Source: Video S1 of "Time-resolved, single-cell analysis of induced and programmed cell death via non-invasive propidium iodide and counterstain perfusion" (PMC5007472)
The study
The authors grow microbes as monolayers in microfluidic chambers, perfuse medium containing a low dose of propidium iodide (PI, 0.1 µM) plus a counterstain, and follow the state of single cells by time-lapse microscopy.

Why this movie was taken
To apply the dual stain to wild-type Corynebacterium glutamicum ATCC 13032 under continuous antibiotic perfusion. Phase contrast is overlaid with PI (red; enters cells with a compromised envelope and binds DNA, also stains extracellular DNA) and violet calcein, CALv (blue; made inside cells by enzymatic activity from CvAM). Six small panels: top, streptomycin 50, kanamycin 50, ampicillin 25 µg/mL; bottom, chloramphenicol 50, kanamycin 25, ethambutol 25 µg/mL. Ampicillin and ethambutol target cell-wall synthesis; the others target protein synthesis. Large right panel: reference without antibiotic. C. glutamicum was imaged every 8 min. Each panel has its own clock in hours, starting at 0.0 or 0.1 and with different end times, and its own 5 µm scale bar; magnifications differ.

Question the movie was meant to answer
How do growth, shape and the two fluorescence signals of individual cells change over time under each antibiotic, compared with the reference?

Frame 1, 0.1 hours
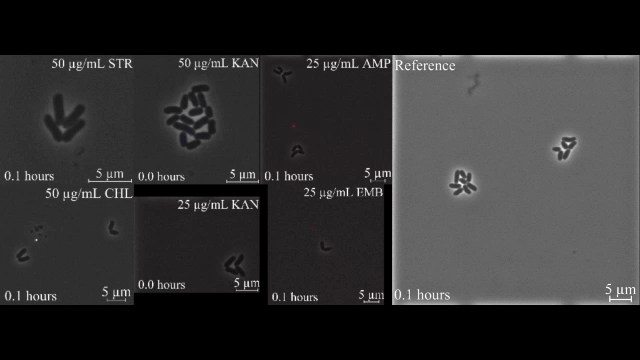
Corynebacterium glutamicum is a rod-shaped actinobacterium that grows by inserting new wall at its poles. Its envelope layers peptidoglycan, arabinogalactan and a mycolic-acid outer membrane over the plasma membrane. After septation, daughters in this genus snap apart but stay hinged, and the V-shaped pairs in most chambers, with four rods fanned together under streptomycin, show the cells had been dividing this way.

The drugs attack this growth at two levels. Streptomycin and kanamycin act on the small ribosomal subunit and chloramphenicol on the large one, while ampicillin blocks peptidoglycan cross-linking and ethambutol blocks arabinan synthesis. The stains ask separate questions: CALv whether a cell has enzymatic activity and retains the product, PI whether its envelope still excludes the dye. A cell may therefore stop growing without dying.

At this point the cells look like ordinary short rods in all chambers, with no swelling or lysis. None is clearly PI-positive, so their envelopes are probably intact; the PI speck lying apart from the cells under ampicillin is probably debris or extracellular DNA. CALv is at most barely detectable, which this early could simply mean little product has accumulated. Colonies start at different sizes, from a single pair under ethambutol to over a dozen cells in 50 µg/mL kanamycin, so each must be judged against its own start.

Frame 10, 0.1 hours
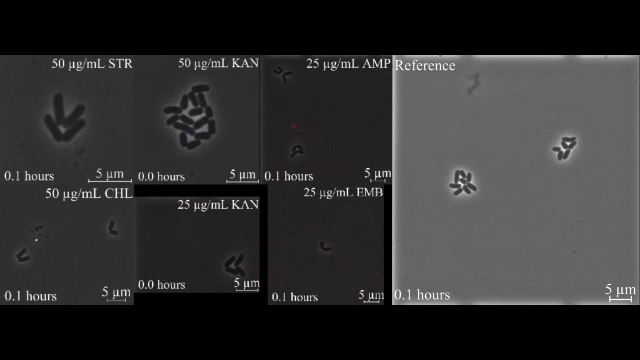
No biological time has passed: every chamber's clock still reads 0.0 or 0.1 hours, and the cells in all seven keep the same number, length and hinged arrangement. The untreated reference cells are just as unchanged, so the stillness of the treated cells says nothing yet about growth arrest. With images taken every 8 min, this is still the starting state of each colony.

The envelopes still appear to exclude PI. A very faint red tinge beside the ethambutol pair is no stronger than the background flicker, so I would not read it as dye entry. Ethambutol, like ampicillin, also has a weak PI speck lying apart from the cells, probably debris or extracellular DNA. In 50 µg/mL kanamycin, a cell or two at the colony edge may carry trace CALv, which would hint that cells already differ in enzymatic activity or retention of the product, but the signal is too weak to rely on.

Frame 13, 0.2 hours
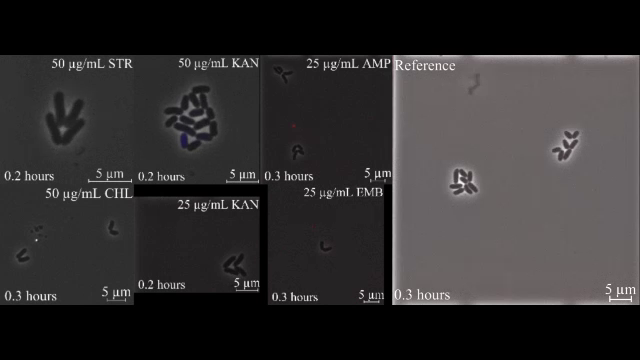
The untreated reference cells are dividing, and one snapping separation falls within this interval. In the smaller colony, a long rod with a waist at its middle has become two daughters joined in a V, taking the colony from six cells to seven. The septum was probably already complete, with the outer wall layer holding the daughters together until it tore on one side. That release is mechanical and fast, whereas elongation is slow and barely measurable here.

In 50 µg/mL kanamycin, one cell at the colony edge is now clearly CALv-positive and a neighbour weakly so, which strengthens the earlier hint of differences between cells. These cells convert and keep more dye than their sisters, perhaps because their envelopes admit more CvAM or they export less. This does not prove they are healthier.

No treated colony clearly gains cells, but the interval is too short to infer arrest. PI still marks no cell convincingly; the reference's reddish cast also fills its cell-free background.

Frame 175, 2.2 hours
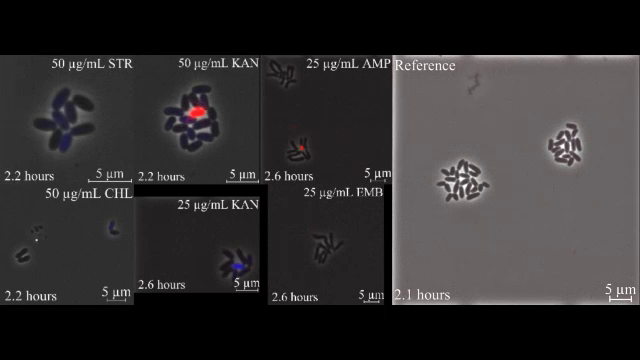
The ribosome inhibitors have now stopped division. Cells under streptomycin and 25 µg/mL kanamycin roughly doubled in number within the first hour, then stalled, probably finishing divisions already under way before protein synthesis failed. In 50 µg/mL kanamycin only one long central rod clearly divided, by 1.1 hours. Chloramphenicol cells enlarged slightly; one rod formed a waist but its halves did not part. Ampicillin cells grew for longer, yet most divisions were over by about 1.2 hours. Their rods then lengthened and stalled near 2 hours, so the wall block already limits them. Only ethambutol cells, like the reference, keep dividing.

CALv rises mainly in the arrested cells, unevenly: one chloramphenicol pair gains it, the other does not. Non-growing cells no longer dilute the product, and may also export less or admit more substrate. The early CALv-bright edge cell in 50 µg/mL kanamycin faded by 0.5 hours, so it was not the stable difference I suggested.

In that colony, one weakly CALv-positive cell turned strongly PI-positive between 1.3 and 1.4 hours: its envelope failed within one imaging interval, while most sisters stayed PI-negative. The new compact PI focus in the lower ampicillin colony could be a dying cell or released DNA.

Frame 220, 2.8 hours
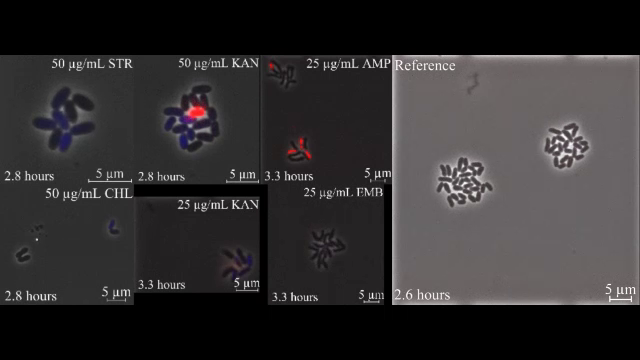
Ampicillin is now killing cells. One rod in the upper colony became PI-positive by 2.8 hours, and in the lower colony a second rod followed at about 3.0 hours and another by 3.3 hours. There PI also spread from the earlier focus along the adjoining rod, favouring a dying cell over free DNA. These colonies had already stopped enlarging, so the membrane probably gives way after continued cutting of a wall that can no longer be cross-linked, rather than through visible expansion. The PI-positive rods keep their outlines, so the envelope leaks without obvious bursting.

Ethambutol cells, by contrast, still multiply and exclude PI. In other work on this species ethambutol blocks polar elongation but leaves septation working (PMC5296602), which would fit division continuing here. The reference also keeps dividing.

The ribosome-inhibited colonies remain arrested, but 25 µg/mL kanamycin is losing cells. The CALv-bright central rod dimmed and looked narrower by 2.7 hours. Between 2.9 and 3.1 hours a neighbouring rod left the colony, opening a gap filled by a diffuse PI haze, and an out-of-focus rod-like body appeared first beside the colony and then farther away. A cell there has probably ruptured or torn loose and spilled some DNA.

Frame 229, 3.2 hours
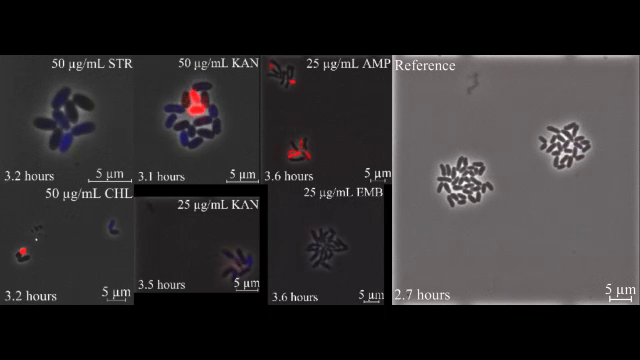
Death is now reaching more cells whose ribosomes are blocked. In 50 µg/mL kanamycin, a second rod touching the first PI-positive cell became strongly PI-positive, and its flanking sisters carry a weak signal, either slow dye entry or partly glow. Kanamycin makes ribosomes misread, and in other bacteria misfolded proteins are thought to damage the membrane, which could explain these failures. The clustering could reflect shared lineage or material released locally. The CALv-positive cell on the other side of the first dead rod has vanished, leaving a gap, so it probably lysed or detached.

Under chloramphenicol, in the pair lacking CALv, PI fills only the outer half of the waisted rod, while its inner half stays dark. The septum had therefore probably sealed two compartments before growth stopped, and one failed without the other. The CALv-positive pair still excludes PI. Arrest therefore need not be harmless, though one cell is weak evidence. Streptomycin cells stay arrested and PI-negative.

Ampicillin adds a further PI-positive cell in each colony; ethambutol cells still exclude PI as their colony expands. In 25 µg/mL kanamycin the haze around the gap weakens, while the narrowed central rod keeps a weak PI signal.

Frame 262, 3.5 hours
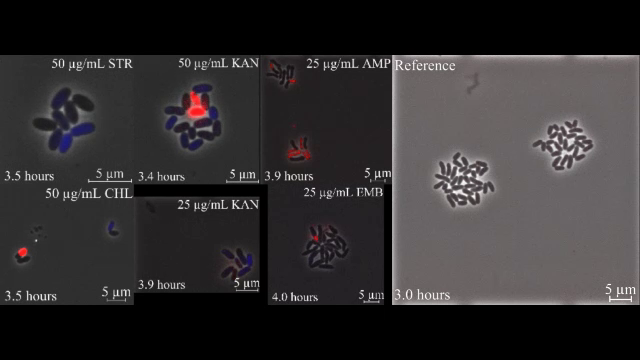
Ethambutol has probably begun to cost cells their envelope integrity. A PI focus appears among the upper rods between 3.8 and 4.0 hours, with weaker signal nearby, while most cells still exclude the dye. Blocking arabinan synthesis weakens the layer that anchors mycolic acids, so an isolated failure is plausible, but released DNA could also give so compact a focus.

Cells that have already died are losing PI. In 50 µg/mL kanamycin, the upper PI-positive rod becomes patchy and dimmer while the rod touching it stays bright, and signal also declines in several ampicillin-killed rods. DNA breakdown or leakage probably removes the binding sites; bleaching alone would not easily explain the difference between adjacent rods. The weakly PI-positive flanking sisters have not progressed, which fits glow or limited dye entry.

Streptomycin cells no longer divide but are swelling: several rods are now about a fifth wider than at 1.0 hour, including one that shows no fluorescence to exaggerate its outline. Volume growth thus outlasts division. CALv still differs between touching sisters, and chloramphenicol cells remain arrested. CALv in 25 µg/mL kanamycin dips and recovers across the whole colony, so I would not call that leakage. Reference cells keep expanding their colonies without PI entry.

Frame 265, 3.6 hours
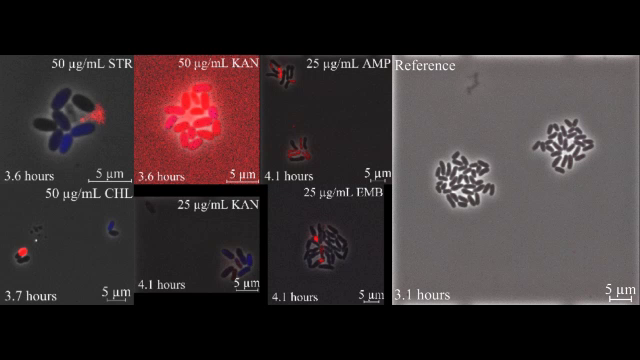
Under streptomycin, a cell has probably lysed and released its DNA. A granular PI-positive cloud now lies outside the rods, beside a CALv-positive one, and a pale remnant among the inner cells suggests a rod that lost its contents. Spilled DNA fits this better than dye entering an intact-looking rod, as happened under ampicillin. The surrounding cells stay PI-negative and keep CALv, so protein-synthesis arrest is not killing them in step.

In 50 µg/mL kanamycin, PI-channel signal floods every cell but also the cell-free background, so this points to a brightness or scaling change rather than mass envelope failure. The rods nearest the dead pair remain the reddest and the CALv-positive edge cells the least, so their earlier differences persist.

Ethambutol cells gain new PI foci deeper in the colony, strengthening the case for progressive envelope failure. In ampicillin's upper colony another rod, at its centre, turned PI-positive within this one imaging interval, so the staggered killing continues. Chloramphenicol and 25 µg/mL kanamycin cells are unchanged, and reference cells remain clear of PI.

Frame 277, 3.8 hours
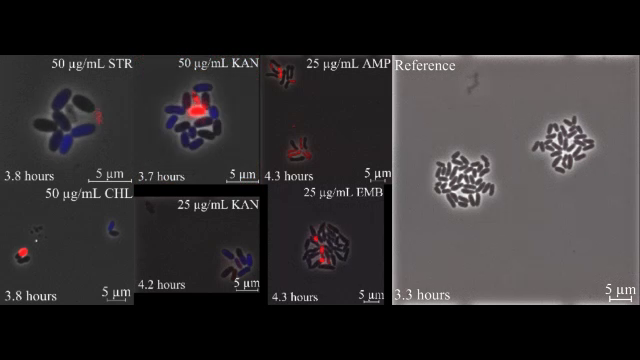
Released DNA is being cleared under streptomycin. The PI-positive cloud has shrunk within one imaging interval to a small patch beyond the tips of the outer rods, probably because perfusion carries the DNA off or nucleases cut it. Such rapid loss fits spilled DNA better than a stained cell, and the neighbouring rods keep their outlines and CALv differences.

In 50 µg/mL kanamycin, the whole-colony PI signal is gone and most cells again show CALv without PI, confirming that the flood was not mass death. The lower dead rod stays intensely PI-positive and the upper one remains patchy. Weak signal in neighbouring cells is strongest on the sides facing the dead pair, favouring glow or adhering DNA over dye entry. Several lower cells lack both signals, so loss of CALv need not mean an open envelope.

Under ethambutol, PI strengthens in a chain of central cells, supporting continuing envelope failure there while outer rods still exclude dye. Ampicillin, chloramphenicol and 25 µg/mL kanamycin cells change little. Reference cells stay PI-negative, with slight rearrangement in the larger colony.

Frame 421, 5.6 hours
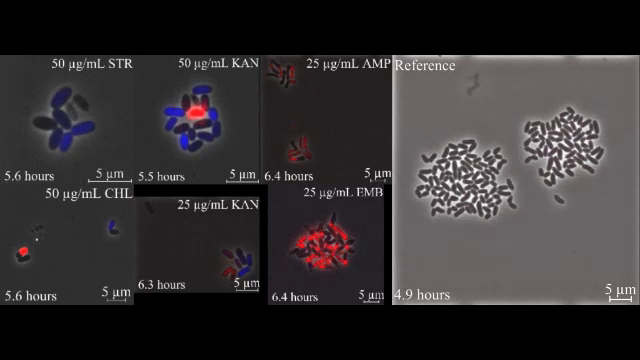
A second cell has now failed under streptomycin. The swollen rod without CALv is engulfed by a PI-positive cloud at 4.1 hours; the signal contracts onto the rod, a streak leaves its outer pole at about 4.8 hours, and all of it is gone by 5.3 hours, leaving a smaller, paler shell. Its DNA was probably extruded, then degraded or washed off. Lack of PI can therefore mean already emptied, so single time points would miss this death. The CALv-positive sisters, also swollen, persist.

Ethambutol cells are dying en masse. From 4.3 hours PI spreads outward from the centre until most of the colony is stained, partly in granules suggesting released DNA, while many outer rods still exclude it. Rods outlasting more rounds of growth on a weakened wall may fail first, but this is a guess.

Ampicillin is still killing: a rod in the upper colony stains by 5.7 hours, one in the lower colony by about 6.0, and half of a long lower rod by 6.4, its other half staying dark. In 25 µg/mL kanamycin, two or three rods slowly gain PI beside CALv-positive sisters. In 50 µg/mL, the upper dead rod loses its PI and edge cells gain CALv. Chloramphenicol cells stay arrested; reference colonies roughly double.

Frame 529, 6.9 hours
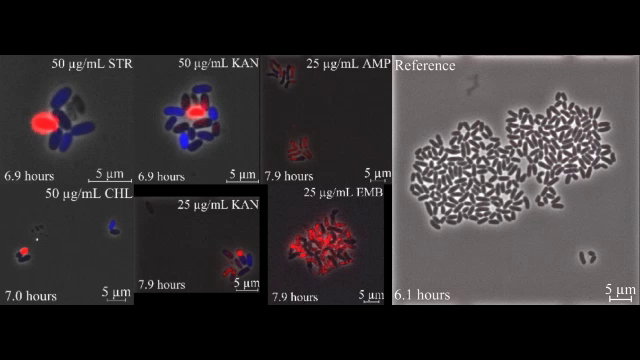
A third streptomycin cell has lost its envelope barrier, but it keeps its DNA. The outer rod that already lacked CALv turned intensely PI-positive between 5.7 and 6.0 hours and has held that signal within a rod-like outline for nearly an hour, unlike the earlier cells whose PI spilled and vanished. The wall probably held while the membrane failed. CALv-positive sisters still exclude PI, so under this drug missing CALv foreshadows death, although whether lost activity or leakage comes first remains unclear.

In 25 µg/mL kanamycin, a bright, compact PI focus appeared by 6.5 hours at a rod beside CALv-positive sisters and has persisted, strengthening the case for staggered envelope failure. In 50 µg/mL, a lower edge cell has lost CALv and gained faint PI, possibly early dye entry.

The chloramphenicol cells beside the dead compartment, blank until now, begin to gain CALv, so they have stayed active. Under ampicillin another rod of the lower colony became PI-positive by 7.0 hours while older signals fade. Ethambutol's PI outlines more whole rods, and its colony still spreads by about a fifth, so PI-negative rods there are probably still growing. Reference colonies covered about 1.6 times more area and met; a newly arrived cell divided too.

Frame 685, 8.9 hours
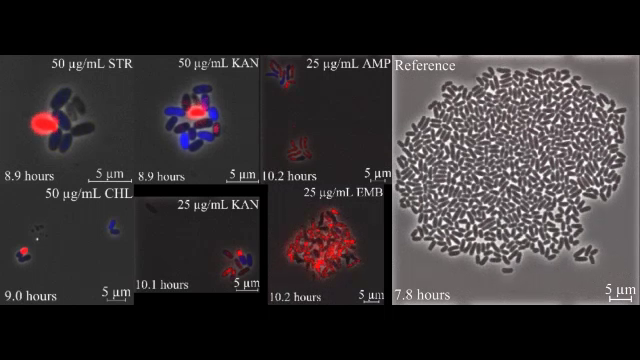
The untreated cells are still growing steadily: the merged reference colony covers about twice the area after 1.7 h, a doubling time of roughly 1.7 h, without visible PI or CALv. Calcein probably stays low because division dilutes it and, as other work on this species indicates, cells secrete it (PMC4625966).

Ethambutol's damage is reaching peripheral cells. The rod at the colony's outermost tip excluded PI at 9.0 hours but admitted it by 9.3 and stained strongly by 9.7, so position delayed rather than prevented envelope failure. The colony nevertheless spread by another fifth or so, and some sisters still exclude PI, some with faint CALv. Under ampicillin, several surviving rods in the upper colony gained CALv, consistent with retained activity after growth stopped, but one sister there turned PI-positive by 10.0 hours.

In 50 µg/mL kanamycin, the lower edge cell acquired a persistent compact PI signal by 7.8 hours, confirming dye entry. An upper flanking cell gained CALv, favouring glow from the dead rod over an open envelope. In 25 µg/mL, one bright rod lost its CALv by about 8.4 hours and shows only a trace of PI.

Under streptomycin, CALv dimmed at 7.6 hours, recovered, then dimmed again, so its present loss need not foreshadow death. Chloramphenicol cells remain arrested as their CALv evens out.

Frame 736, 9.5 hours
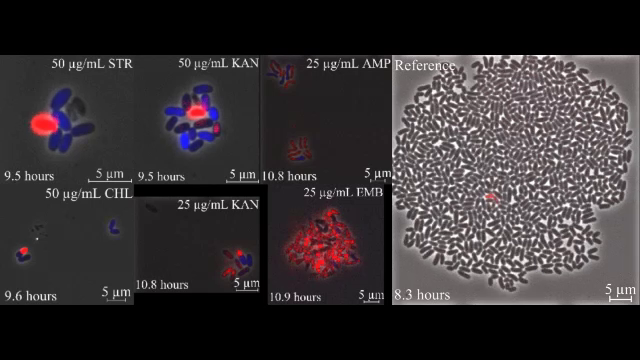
Death has now appeared without any antibiotic. Inside the untreated colony, PI marks one rod, or possibly a hinged pair, at 8.2 hours and still marks it at 8.3, while hundreds of neighbours exclude the dye and keep the colony expanding. Its envelope therefore failed within about one imaging interval, and the signal follows cell outlines rather than forming a cloud. Such isolated loss points to a cell-intrinsic cause. The prophage CGP3 of *C. glutamicum* ATCC 13032 is known to activate spontaneously (PMC6173762), so prophage induction is one candidate; damage during division is another.

Under streptomycin, all five CALv-bearing sisters recovered together by 9.1 hours, one image after dimming, and stayed bright, so the earlier dimming was not a step toward death. So brief a dip, shared by every sister in this chamber but not by the 50 µg/mL kanamycin cells at the same moment, suggests detection rather than biology or dye supply. The retained-DNA cell remains strongly PI-positive.

In ampicillin's lower colony, the dark half of the long rod gained CALv by 10.8 hours beside its PI-positive half, showing activity persists there too. The other drug-treated colonies remain essentially unchanged.

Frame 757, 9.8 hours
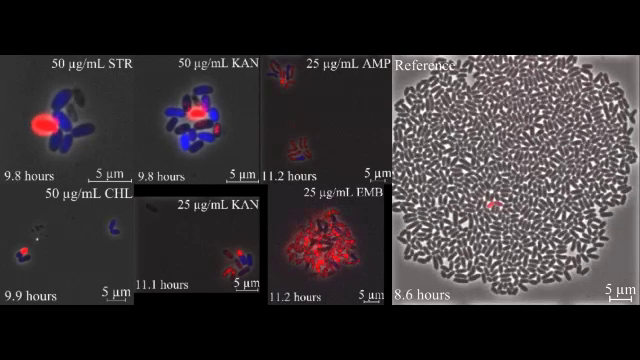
Dying cells in the untreated colony are being carried along by the growth of living neighbours. The PI signal persists for the whole interval and by 8.6 hours resolves into two end-to-end rods forming a shallow arch, one stained more strongly than the other, so I now favour a hinged pair over a single rod. Two sisters failing together would fit a shared inherited cause, such as prophage induction or faulty septation, though I cannot separate these. The pair is reoriented, probably because dividing neighbours push on it. Surrounding cells still exclude PI as the colony expands, so there is no sign yet of death spreading.

Ampicillin has now killed a rod that had regained CALv. In the upper colony it dims by 10.8 hours and is strongly PI-positive at 11.0, so late activity did not protect it.

Under streptomycin, a rod lacking both dyes swings outward from its CALv-positive sister between 9.7 and 9.8 hours. Without visible growth there, this is probably passive pivoting, perhaps of an emptied shell pushed by flow. Ethambutol's central PI looks more broken up, consistent with continuing DNA loss. The other treated colonies show no new death.

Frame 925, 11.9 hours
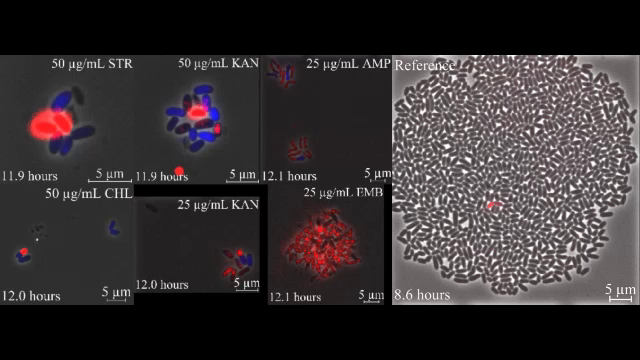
Cells that were metabolically active are now dying abruptly under both aminoglycosides. Under streptomycin, a CALv-positive rod touching the PI-retaining cell lost CALv and became intensely PI-positive between 9.8 and 10.1 hours, then kept its outline. This corrects my suggestion that missing CALv foreshadows death here: a cell can retain calcein until its membrane fails.

In 50 µg/mL kanamycin, the lower-edge cell with the brightest CALv ruptured between 10.8 and 11.1 hours. PI-positive material bulged from it, and by 11.4 hours a compact round body had moved clear of the colony, leaving a few PI specks and then a pale shell. The wall probably tore locally, ejecting DNA-rich contents as a clump or membrane-bound body. Neighbouring sisters still exclude PI, so death remains staggered.

Chloramphenicol cells stay arrested. The reference clock has stopped at 8.6 hours, and the ampicillin, ethambutol and 25 µg/mL kanamycin clocks at 12.0–12.1, so stillness after those times is not growth arrest.

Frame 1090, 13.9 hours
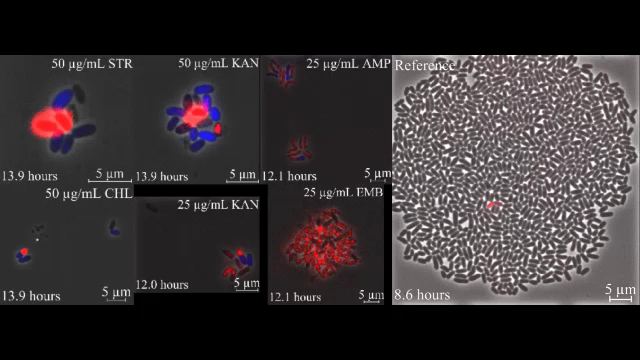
Another cell in the 50 µg/mL kanamycin colony has burst, this time in its interior. Between 12.5 and 12.8 hours a PI-positive mass filled the space beside the long-dead rod and spread over neighbouring cells, which fits spilled DNA. Its source is probably the sister just below that rod, which long carried little CALv and a weak PI speckle: PI floods it at 12.7 hours and drains away, leaving a pale shell by 13.3. The dead rod stays bright and distinct, so it is not the main source. The mass contracts somewhat by 13.3 hours, then persists to 13.9, far longer than the first cloud under streptomycin. Surrounding cells probably trap the DNA and shield it from flow.

The round body ejected earlier leaves during the same step, probably carried off by perfusion. Most outer sisters retain CALv and exclude PI, so nearby death has not obviously spread to them.

Under streptomycin, the two PI-positive rods still hold their DNA beside CALv-positive sisters. Chloramphenicol cells are diverging: those beside the dead compartment keep gaining CALv, while in the separate hinged pair one rod loses almost all of it without PI entry and its sister remains bright. The other four clocks have stopped.

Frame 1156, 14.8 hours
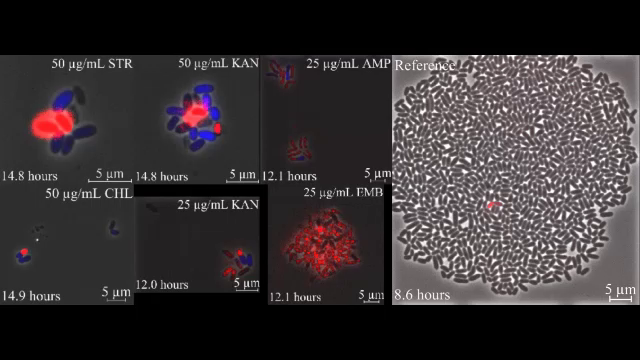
No further cell dies or divides in the three chambers whose clocks still run, so this hour shows stable coexistence of dead and persisting cells. Under streptomycin, the two PI-positive rods keep their signal and shape, so their walls still hold DNA that has not been degraded to the point of losing the dye. The sisters touching them still exclude PI and retain CALv, with only small fluctuations. Contact with a dead cell has therefore not compromised their envelopes within almost five hours of the last death there.

In 50 µg/mL kanamycin, the interior PI-positive mass barely changes, which fits DNA trapped among packed cells and clears far more slowly than DNA exposed to flow. Outer sisters stay CALv-positive. Under chloramphenicol, a PI-positive rod likewise persists beside CALv-positive neighbours, but in the separate hinged pair the one rod still bright with CALv fades to about half, without PI entry. Retained calcein shows that the bright cells' membranes still hold it, but without drug removal it cannot show whether they could resume growth.

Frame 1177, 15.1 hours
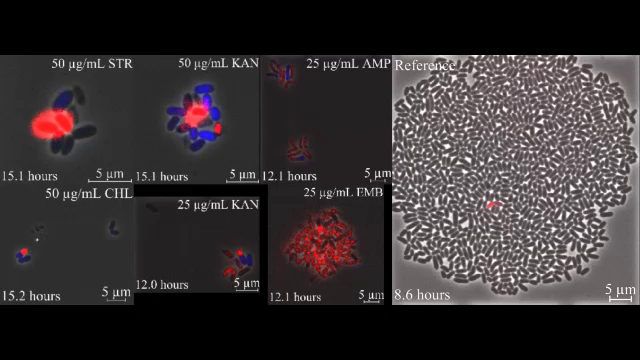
No cell visibly dies, divides or changes shape in the three chambers whose clocks still run, so the dead and persisting cells continue to coexist. In 50 µg/mL kanamycin, CALv dims across the colony at 14.9 hours and returns by 15.1. So rapid and shared a change probably reflects detection; membranes that had opened in every sister would be unlikely to reseal and refill together. The PI-positive interior mass and ruptured edge cell barely change meanwhile.

Under streptomycin, CALv has now faded in the lower and outer sisters, while the upper one keeps more. These cells still exclude PI and keep their outlines, and they recovered from similar dips earlier, so this single drop does not show lost activity or leakage. The two dead rods still hold PI-stained DNA. Chloramphenicol cells remain arrested, with CALv-positive cells beside the dead rod. In the separate pair, the last CALv-bearing rod continues to fade from image to image while those neighbours stay bright, so this loss belongs to the cell rather than to detection.

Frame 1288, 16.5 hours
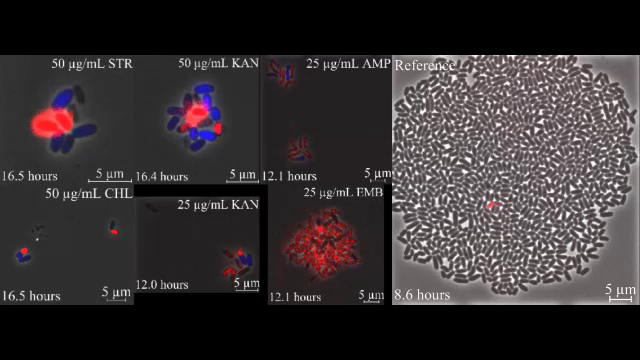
Chloramphenicol-arrested cells can still die very late: in the hinged pair that had excluded PI for over 15 hours, one rod has now lost its envelope barrier. Its CALv, fading over the preceding hours, is gone by 15.3 hours; PI is barely visible at 15.8, clear by 16.1 and strong by 16.5. A slow loss of activity or calcein retention thus preceded envelope failure. PI stays within the rod, so the wall probably holds. Its sister lost CALv earlier still yet excludes PI, so missing calcein does not fix the time of death, and even two cells from one division fail separately. Blocked protein synthesis may have left this cell unable to maintain its envelope.

Under streptomycin, the lower and outer sisters regained CALv in the next image, by 15.3 hours, and kept it, supporting the view that the dip was not membrane failure. In 50 µg/mL kanamycin, the rod lying sideways against the PI-positive mass loses about half its CALv by 16.4 hours while other outer sisters keep theirs. It may be weakening, but its free end shows no clear PI; signal at the end facing the mass could be glow or adhering DNA.

